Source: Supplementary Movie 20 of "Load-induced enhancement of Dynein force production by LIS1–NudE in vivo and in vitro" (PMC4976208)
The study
The authors use an optical trap as a controlled obstacle to lipid droplets carried along microtubules by kinesin and dynein, in COS1 cells and with purified droplets, and test what the dynein regulators LIS1, NudE/NudEL and dynactin do when the motors work under load.

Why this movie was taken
It belongs to the cell-free part. Lipid droplets purified from COS1 cells by flotation are put, with ATP, in a chamber with static taxol-stabilised microtubules of known polarity, at room temperature. The optical trap brings a droplet into contact with a microtubule. The caption mentions no antibody or NudE fragment. The image is greyscale, apparently DIC, with no fluorescent marker. One narrow panel; the boxed word "Plus" near the top presumably marks the microtubule plus-end side. Scale bar 1 µm. A partly cropped printed counter runs from 1056.7 to 1080.2, probably seconds (700 frames). Trap settings for this clip are not stated.

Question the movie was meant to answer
Does a purified droplet interact with the microtubule and move along it, in which direction, and how does it behave over time in the trap?

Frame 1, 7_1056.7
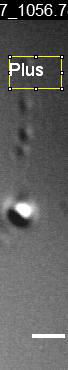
The system is a single lipid droplet from COS1 cells, taken out of the cytoplasm but probably still carrying some of its own motors. Its neutral-lipid core refracts light strongly, which makes it the high-contrast body here, roughly 0.8 µm across, and also lets an optical trap hold it. In cells, kinesin pulls such droplets toward microtubule plus ends and dynein pulls them toward minus ends, each motor stepping by hydrolysing ATP. Dynactin, LIS1 and NudE/NudEL are known from other work to tune how dynein engages and holds on under load.

Here the microtubule is taxol-stabilised and static, so directed motion along it would point to motors on the droplet. The trap acts like a spring, resisting more as the droplet is pulled from its centre. The experiment asks which motor engages, and whether it stalls, detaches or persists.

At this moment the droplet sits alone on the minus-end side of the "Plus" label. Several faint, smaller particles line up toward the plus end, possibly stuck along the microtubule, which I cannot resolve itself. One frame cannot show whether motors are bound or whether the droplet is merely held by the trap; sustained displacement along the track would favour motors, while jitter about one point would suggest trapping or tethering.

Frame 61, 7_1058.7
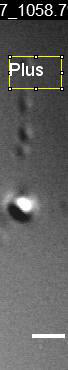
The droplet has begun moving toward the microtubule plus end, the direction expected if kinesin on its surface has engaged the track and is stepping on ATP. It advances about 0.15–0.2 µm while the small particles ahead of it stay in place, so stage drift does not explain the shift.

The droplet barely moves at first, covers most of the distance between roughly 1057.1 and 1057.8 at about 0.2 µm/s, and then creeps and nearly halts by 1058.7. If the trap is fixed, this slowing is what a rising spring load would do to kinesin, and the halt could be a stall. Kinesin at low load and saturating ATP is known to move several times faster.

The droplet holds its forward position instead of snapping back, so any attached motors have not visibly let go. A short advance could also come from trap repositioning or from fluctuation within a weak trap, and neither the trap centre nor the motors can be seen.

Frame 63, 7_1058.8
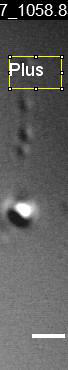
The droplet has just lost its hold on the microtubule, most likely because its plus-end-directed motors, presumably kinesin, detached under load and the trap pulled it back. It jumps about 0.17 µm toward the minus end between one frame and the next, giving up all the ground it took over 1.5 s to gain, while the small particles toward the plus end stay in place.

The asymmetry is the main clue: a slow climb, a near-halt, then a return at 2.5 µm/s or more is what motors stepping against a spring and then letting go would produce. The droplet lands within about 0.01 µm of where it started, so the trap centre had not moved, which makes trap repositioning a weaker explanation for the earlier advance.

Dynein also pulls this way, but so abrupt a return to exactly the resting position fits passive recoil better. A chance fluctuation in a weak trap now looks unlikely, because the droplet shifted by less than about 0.01 µm from frame to frame at rest before the climb; repeated climbs and snaps would settle it.

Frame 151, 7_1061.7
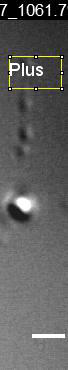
The droplet appears to have re-engaged the microtubule and begun a second run toward the plus end, again as expected if kinesin is pulling against the trap. After the snap-back it stays at its resting position for about 1.4 s, probably while no motor is productively bound and the trap keeps its surface close enough to the track for one to rebind. It then advances about 0.12 µm between roughly 1060.2 and 1060.6, at about 0.3 µm/s, and creeps on at a few hundredths of a micrometre per second to about 0.17 µm, while the small particles ahead stay in place.

This repeats the first climb in direction and extent, with a somewhat faster start, which strengthens the case for motors. While waiting, the droplet moves by less than 0.01 µm from frame to frame, so the trap holds it tightly and a chance fluctuation is an unlikely cause of either climb. The slowing fits rising load, but the droplet is still inching forward, so it has not clearly stalled. No minus-end movement appears during the wait, so dynein shows no visible activity here, though it could be present and inactive.

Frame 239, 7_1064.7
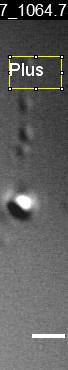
The droplet's motors seem to have reached a hold: they creep a little farther toward the plus end, then keep the droplet almost still without letting go. It gains about 0.06–0.07 µm, nearly all by about 1063.1 and at roughly 0.04 µm/s, several times slower than the start of this run. For the last 1.5 s or so it stays within about 0.01 µm, while the small particles ahead of it do not move.

The total advance from rest is now about 0.23 µm, clearly beyond the 0.17 µm at which the first run let go. If the trap is fixed, the motors are carrying more load than at that first detachment, so the first run probably ended before the motors' limit was reached. Other optical-trap work finds that many single-kinesin runs end this way, before stall (PMC13384491). The longer hold here may reflect chance variation in detachment or an extra engaged motor. Opposing dynein or a non-motor tether could also hold the droplet; a later snap-back would show that the trap is still pulling on it.

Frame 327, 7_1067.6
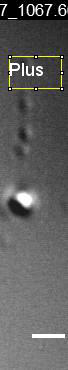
The droplet's motors resume their plus-end climb, so the hold described in the last note was a pause and not a final stall. The droplet advances about 0.08–0.1 µm at a fairly even 0.04 µm/s from about 1064.7, reaching roughly 0.33 µm near 1067.2. Since then it has stayed within about 0.02 µm, while the small particles ahead do not move.

The droplet is now a little over 0.3 µm from its resting position, nearly twice as far as the first run reached. If the trap is fixed, the motors are sustaining much more load than when they detached before. Kinesin may have let go early in the first run, or a second kinesin may now be sharing the load; the frames cannot tell these apart. A rigid tether is now unlikely, since it would not let the droplet advance, but slow trap drift could contribute. No clear backward slip appears, so dynein shows no visible minus-end pull.

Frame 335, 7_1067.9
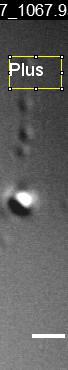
The droplet's motors hold their ground: over about 0.3 s the droplet neither climbs clearly further toward the plus end nor slips back, and any shift is about 0.01 µm, little more than the scatter between neighbouring frames. The small particles ahead also stay put.

This extends the hold that began near 1067.2 to roughly 0.7 s, a little over 0.3 µm from rest. Earlier, the droplet fell back within about 0.1 s, so if the trap is still pulling, at least one attachment to the microtubule is probably bearing the load throughout this interval. Kinesin near its stall force is the simplest reading, but a balance with dynein would look the same. The interval is too short to separate a true stall from another pause; a further climb would indicate a pause, and a snap-back would show the load was real.

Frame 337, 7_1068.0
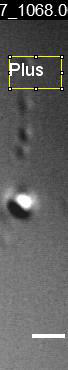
The droplet's motors have lost some of their grip: the droplet slips about 0.07 µm toward the minus end between one frame and the next, while the small particles ahead stay put. This is many times the frame-to-frame scatter and ends a hold of roughly 0.7 s, so the droplet was probably under real load and not simply parked.

Unlike the first release, this slip gives up only about a fifth of the 0.32 µm advance. A fully freed droplet should recoil to the trap centre well within 0.1 s, so partial recoil suggests that one of several kinesins let go while another held, or that a detached motor rebound during the fall. Cargoes pulled by teams of kinesins are known to slip back like this without returning to the trap centre (PMC13384491). A slip of one kinesin is less likely, because single-motor backslips are mostly 8–32 nm (PMC7732724). A brief dynein pull is possible, though so abrupt a slip fits recoil at least as well. The frame may also have caught a larger recoil under way, in which case the droplet should be back near rest almost immediately.

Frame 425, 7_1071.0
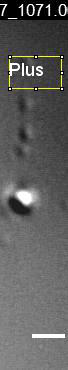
The droplet's motors kept hold of the microtubule after the slip and have now climbed back past the point they lost. The droplet sits almost motionless at its slipped position, about 0.25 µm from rest, until about 1068.5, then advances about 0.12 µm toward the plus end by 1071.0, in small gains separated by slower stretches and averaging roughly 0.04 µm/s. The small particles ahead stay in place. This excludes a full recoil caught midway, the alternative raised last time, because the droplet never fell any farther.

The slip therefore looks like a partial loss of grip, probably one kinesin releasing while another held, or a quick rebinding. The droplet is now 0.37 µm from rest, its farthest so far and more than twice the first run's reach, so the earlier hold was not a fixed stall limit if the trap is stationary. Extra kinesin engagement could explain this, as could slow trap drift. Dynein still shows no sustained minus-end pull.

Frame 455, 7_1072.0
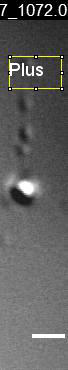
The droplet's motors have broken out of the slow, halting climb and are now running toward the microtubule plus end, probably because the load on them has fallen. The droplet gains about 0.3 µm in one second, nearly as much as it had kept from the whole preceding climb. Its average speed is roughly 0.3 µm/s, about seven times that of the last stretch, with a brief slowing near 1071.4 and nearly 0.4 µm/s by the end. The particles ahead stay in place.

With a fixed spring-like trap, going farther should slow kinesin, yet it speeds up. The change begins nearly 0.4 µm from rest, about the droplet's radius, and trap force is known to weaken at about that distance, so the motors may have pulled it free. The droplet also drifts almost 0.1 µm sideways, after staying within about 0.02 µm of one line until now, as expected if the trap no longer confines it. The operator could instead have lowered, switched off or moved the trap, although no sudden jump marks such a change.

Additional kinesins joining could contribute. The droplet is now about 0.66 µm from rest and shows no backward slip, so dynein offers no visible opposition.

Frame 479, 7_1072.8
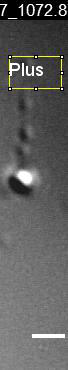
The droplet's motors keep carrying it toward the microtubule plus end at an almost even pace, more like transport under little load than a pull against a stiffening spring. The droplet advances about 0.3 µm in 0.8 s, roughly 0.4 µm/s, with only one pause of about 0.1 s near 1072.5 and no backward slip, while the small particles ahead stay put.

It is now nearly 1 µm from rest, more than its own diameter. If the trap were still centred there, its pull should have largely faded, so the lack of slowing strengthens the case that the droplet has escaped or that the trap was switched off. The droplet also jitters sideways several times more than it did during the slow climb, which fits cargo on motor links without a trap to steady it and argues against a trap moved along with it. The absence of detachment fits kinesin stepping processively, perhaps with several motors engaged, though their number is invisible. The pace remains below typical unloaded kinesin speed, so residual load, limiting ATP or drag from inactive motors could be slowing it. Dynein produces no visible reversal.

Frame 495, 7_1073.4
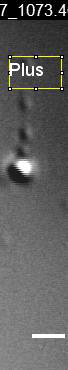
The droplet's motors are still carrying it toward the microtubule plus end, with one quick forward lurch in an otherwise even run. The droplet advances about 0.3 µm in 0.6 s. It first keeps its earlier pace of roughly 0.4 µm/s, then gains about 0.13 µm between one frame and the next near 1073.2, and afterwards continues more moderately. The more distant particles ahead stay in place, so the lurch is not stage movement.

Over that moment the droplet reaches about 2 µm/s, well above the speed at which kinesin usually walks unloaded at room temperature. Kinesin stepping alone may therefore not explain it: a dragging motor or other attachment may have let go, allowing the droplet to relax forward, or it may have swung on its flexible motor links.

Now about 1.3 µm from rest, its leading edge has begun to overlap the nearest small particle without slowing, so that particle is not yet an effective obstacle. Neither recoil nor dynein-driven reversal appears, further supporting a run largely free of the original trap.

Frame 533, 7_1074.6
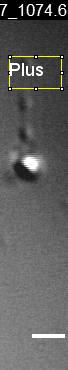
The droplet's plus-end run has stalled, probably because something at the nearest small particle blocks it or its motors. It gains only about 0.1 µm, nearly all before 1073.8, then stays within about 0.01 µm along the track for most of 0.8 s, about 1.4 µm from rest. The particle lies roughly one droplet radius ahead, so the droplet stops where the two should touch, and the last note's view that this particle was no effective obstacle now looks doubtful.

While stalled, the droplet shifts about 0.2 µm sideways from the track, with roughly half of that in the last 0.2 s. The two farther particles stay put, so this is not stage drift. The droplet may be swinging around its motor links as kinesin pushes it against the obstruction. The nearest particle fades from view, perhaps covered by the droplet's optical halo or displaced; the frames cannot tell.

An attachment to the microtubule very probably persists, because a free droplet of this size could not stay so still along the track. A repositioned trap could also produce both the halt and the sideways shift. Dynein produces no sustained minus-end movement.

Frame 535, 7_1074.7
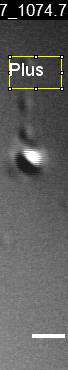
The droplet has abruptly come past its stall, jumping about 0.2 µm toward the microtubule plus end between one frame and the next, to about 1.6 µm from rest. That is near 3 µm/s, too fast for ordinary kinesin stepping, while the two farther particles stay put. If the nearest particle was snagging the droplet or its motors, the snag probably gave way, letting strained motor links relax forward, much like the lurch near 1073.2 but about half as large again. The direction argues against recoil to the original trap position and against a dynein pull.

The droplet also moves about 0.06 µm farther sideways, so it is not dropping back onto the track as a simple swing around the obstruction might predict. A free droplet this size could diffuse a comparable distance in this time, so detachment now deserves some weight, and a repositioned trap could do the same. Renewed steady progress along the track would favour attached motors; wandering in all directions would favour release.

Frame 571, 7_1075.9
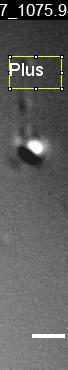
The droplet's motors still appear to hold the microtubule, and plus-end transport has resumed after another pause, carrying the droplet past the nearest particle at its side. The droplet gains another 0.06 µm by 1074.8, then makes almost no forward progress until about 1075.5 while settling about 0.3 µm to one side of the track line. Next it advances about 0.2 µm in 0.2 s, slips back about 0.07 µm for one frame, and recovers to roughly 1.9 µm from rest. At about 1 µm/s this burst is at the fast end of kinesin's unloaded range, and the small slip may be one link letting go and catching again.

The pause is informative: a free droplet this size would probably wander several tenths of a micrometre in 0.6 s, but this one stays within about 0.05 µm along the track and, late in the pause, within about 0.02 µm sideways. I would therefore lower the weight the last note gave to detachment. Such stillness is more than one loose link should give, so extra attachments, contact with the particle or glass, or a trap may be helping to hold it.

The sideways position lets the droplet's centre pass the nearest particle, and its leading edge now reaches the next one. It shows no sustained dynein-like reversal.

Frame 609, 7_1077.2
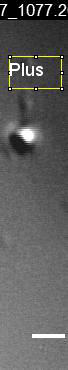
The droplet's motors have carried it farther toward the microtubule plus end, and it has swung back over the track, which fits a droplet still attached by flexible motor links. It gains about 0.17 µm by 1076.1, most of it in a lurch of about 0.12 µm between two frames, too fast for ordinary stepping. It then makes almost no progress until about 1076.5 while overlapping the second particle. By 1076.8 it has shifted about 0.2 µm sideways, back toward the line of particles, and gained another 0.1 µm, then creeps on to roughly 2.2 µm from rest, over the second particle. The farthest particle stays put.

This lateral return is what the swing explanation predicted and had lacked, so motors pausing at an obstruction and then passing it now look more likely than release. During the pause the droplet stays within a few hundredths of a micrometre, apart from one brief sideways flick of about 0.1 µm within a frame. That suggests a link that is usually taut or braced and only sometimes loose; a moving trap remains possible. Dynein still produces no sustained reversal.

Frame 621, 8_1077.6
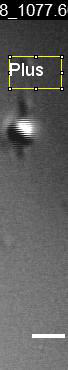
The droplet's motors have carried its centre past the second particle and on toward the microtubule plus end, finishing with another quick lurch. After almost no net progress at first, the droplet gains about 0.14 µm by 1077.5, at roughly 0.5 µm/s and within kinesin's usual range. It then jumps a similar distance in under 0.1 s, reaching about 2.5 µm from rest.

A small dark feature now emerges behind the droplet. It lies where the nearest particle lay at the start, so it is that particle, still stuck to the track or glass; the droplet passed over or around it without sweeping it along, and its fading near 1074.6 was concealment. The droplet still covers the second particle.

The lurch, near 2 µm/s, is too fast for ordinary kinesin stepping. A snag on the particles beneath or behind it probably gave way and strained motor links relaxed forward; Brownian swing on a loose tether could add to it. The droplet stays on the track line and shows no sustained reversal, so dynein again has no visible effect.

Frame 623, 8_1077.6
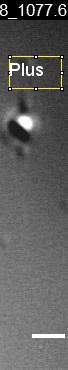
The droplet finishes its lurch toward the microtubule plus end, probably as strained motor links relax after a snag gave way. It settles about 0.1 µm beyond its leading position in the previous frame, roughly 2.65 µm from rest, within the same tenth of a second. The nearest particle, now behind it, and the farthest one still ahead stay in place.

That earlier frame interlaced two positions at least 0.1 µm apart. If its two fields were the usual 17–20 ms apart, the droplet moved at 6 µm/s or more, so the last note's 2 µm/s is better read as a lower limit. Kinesin cannot step that fast, but a droplet on a flexible tether could cover this distance by elastic recoil or Brownian swing.

The doubled outline is now gone, so the droplet moved little during this frame, as expected if its links have relaxed and still hold it near the track. One quiet frame cannot exclude brief detachment. Dynein shows no visible reversal.

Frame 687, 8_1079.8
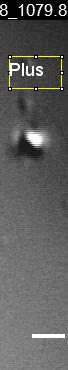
The droplet has probably lost its hold on the microtubule at about 1079.5, ending its plus-end run with a large backward displacement. It first makes almost no forward progress for about 1.4 s just short of the last particle. Meanwhile it moves out to about 0.4 µm off the track line, sits there within about 0.01 µm for 0.3 s, then jumps back to about 0.2 µm and again stays put. Such stillness at separate positions suggests a changing set of attachments, or bracing against the glass or particles, more than free swinging on one loose link. It then lurches about 0.2 µm forward in little over 0.1 s and holds until 1079.46, roughly 2.9 µm from rest and overlapping the last particle.

The droplet next falls back over 0.3 µm between two frames, moves across the track line to the other side, and crosses back again. By 1079.8 it lies about 0.75 µm toward the minus end and about 0.35 µm sideways, over the second particle, while the farthest particle stays put. Averaging about 2 µm/s, this is fast for dynein walking, and the swings to both sides argue against a simple reversal along the track. Kinesin detachment followed by Brownian motion fits best; recapture by a trap is also possible.

Steady minus-end travel along the track would be needed to support a dynein pull. Continued random wandering would favour release.

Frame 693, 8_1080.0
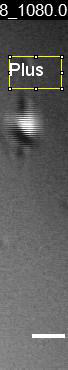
The droplet now moves as if released from the microtubule, wandering in several directions instead of walking along it. It moves about 0.2 µm back toward the plus end while swinging about 0.3 µm to the track line, continues about 0.2 µm to the opposite side by 1079.9 with little forward gain, then returns sideways by about 0.2 µm and gains another 0.15 µm by 1080.0. The farthest particle stays put, and the nearest particle starts to reappear behind the droplet.

The net forward shift of about 0.4 µm in 0.2 s is too fast for ordinary kinesin stepping. A free droplet this size in water would diffuse roughly 0.3 µm along each axis in 0.1 s, somewhat less near the glass, so Brownian motion is sufficient. These steps are many times larger than those the droplet made while it was held. The quick reversal of the backward displacement weakens a dynein pull or stiff recapture by the trap. A long, loose tether is still possible, because the droplet remains within a few tenths of a micrometre of the track; drifting farther away would confirm release.

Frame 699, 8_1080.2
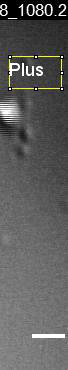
The droplet has most likely come off the microtubule, because it now moves away to the side. It first wavers about 0.15 µm, then jumps roughly 0.5 µm sideways and 0.2 µm toward the plus end by 1080.1. By 1080.2 it is a little farther out, about 0.55 µm from its line along the track, and the panel edge begins to cut it off.

With a radius near 0.4 µm and motor links of roughly 0.1 µm or less, a droplet held by kinesin should swing no more than about 0.5 µm, so its distance alone barely exceeds a normal tether. The stronger sign is continued movement of tenths of a micrometre in both directions at every frame. Brownian motion could produce these jumps; a trap or flow moving the droplet cannot be excluded. Because the departure is sideways, dynein walking along the track does not explain it.

The droplet uncovers the second particle, still in line with the nearest one behind it, so both stayed stuck to the track or glass while the droplet passed over or around them.

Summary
A lipid droplet purified from COS1 cells probably still carries kinesin, which steps on ATP toward the microtubule plus end while an optical trap pulls back like a spring. From 1056.7 to 1058.7 the droplet climbed 0.17 µm and slowed, then snapped fully back to rest within about 0.1 s, as expected when motors detach under load. After about 1.4 s it re-engaged. From 1060.2 it climbed slowly with pauses, lost only about a fifth of its advance in a slip at 1068.0, and reached 0.37 µm by 1071.0. It then sped up to about 0.3–0.4 µm/s and began to jitter sideways, probably because the trap's hold weakened. From 1073.2 it ran, paused and lurched past two small particles on the track line, shifting sideways by up to about 0.4 µm. After a farthest held position near 2.9 µm, it let go at about 1079.5, fell back, wandered and moved off sideways by 1080.2, most likely released. Neither motors nor trap are visible.

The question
The movie answers partly. The droplet very probably interacts with the microtubule and moves along it toward the plus end: net progress between 1056.7, 1067.6, 1072.8 and 1077.2 is in one direction while the uncovered particles stay put. Under probable trap load it shows slow climbs, holds, a full release (1058.8), rebinding (about 1060.2) and a partial slip (1068.0); the second engagement then lasts over 10 s in the probable trap without full release. In a sister clip labelled on the minus-end side, a purified droplet makes similar holds and snap-backs toward the minus end, so the preparation can move either way; here no sustained dynein-driven reversal appears. The later run, from about 1071, suggests escape from the trap or a change in it. The sudden wandering from 1079.5 and the sideways departure suggest detachment. Motor identity, force and stall are not established without trap position and stiffness, and this is one droplet.

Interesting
First, the droplet's second climb reaches more than twice the first detachment distance and survives a partial slip at 1068.0. Several kinesins may share the load, with one letting go while another holds; teams of kinesins are known to slip without returning to the trap centre (PMC13384491). Moderate confidence; slow trap drift could contribute. Record calibrated force traces while partially inhibiting kinesin-1, and look for fewer partial slips and lower peak forces.

Second, the droplet pauses at particles, moves to the side, then lurches at about 2 µm/s or more (1074.7, 1077.5), leaving the particles in place. The first stall begins where droplet and particle should touch. Flexible links may store strain at a snag and let the cargo pass around it. Moderate confidence that snags matter, low for the mechanism. Track droplets in three dimensions on clean tracks and tracks with defined roadblocks.

Third, the droplet's sideways movement is within about 0.02 µm during the loaded climb and several times larger from about 1072. Loss of trap confinement is the likelier cause, because droplets in two sister clips show the same rise when they leave their resting positions. Yet the droplet later sits nearly still at offsets of 0.2–0.4 µm between jumps, which a single loose tether would not allow; extra attachments or contact with the glass may brace it. Low confidence. Compare lateral fluctuations with the trap off, across different kinesin numbers and with the microtubule raised off the surface.

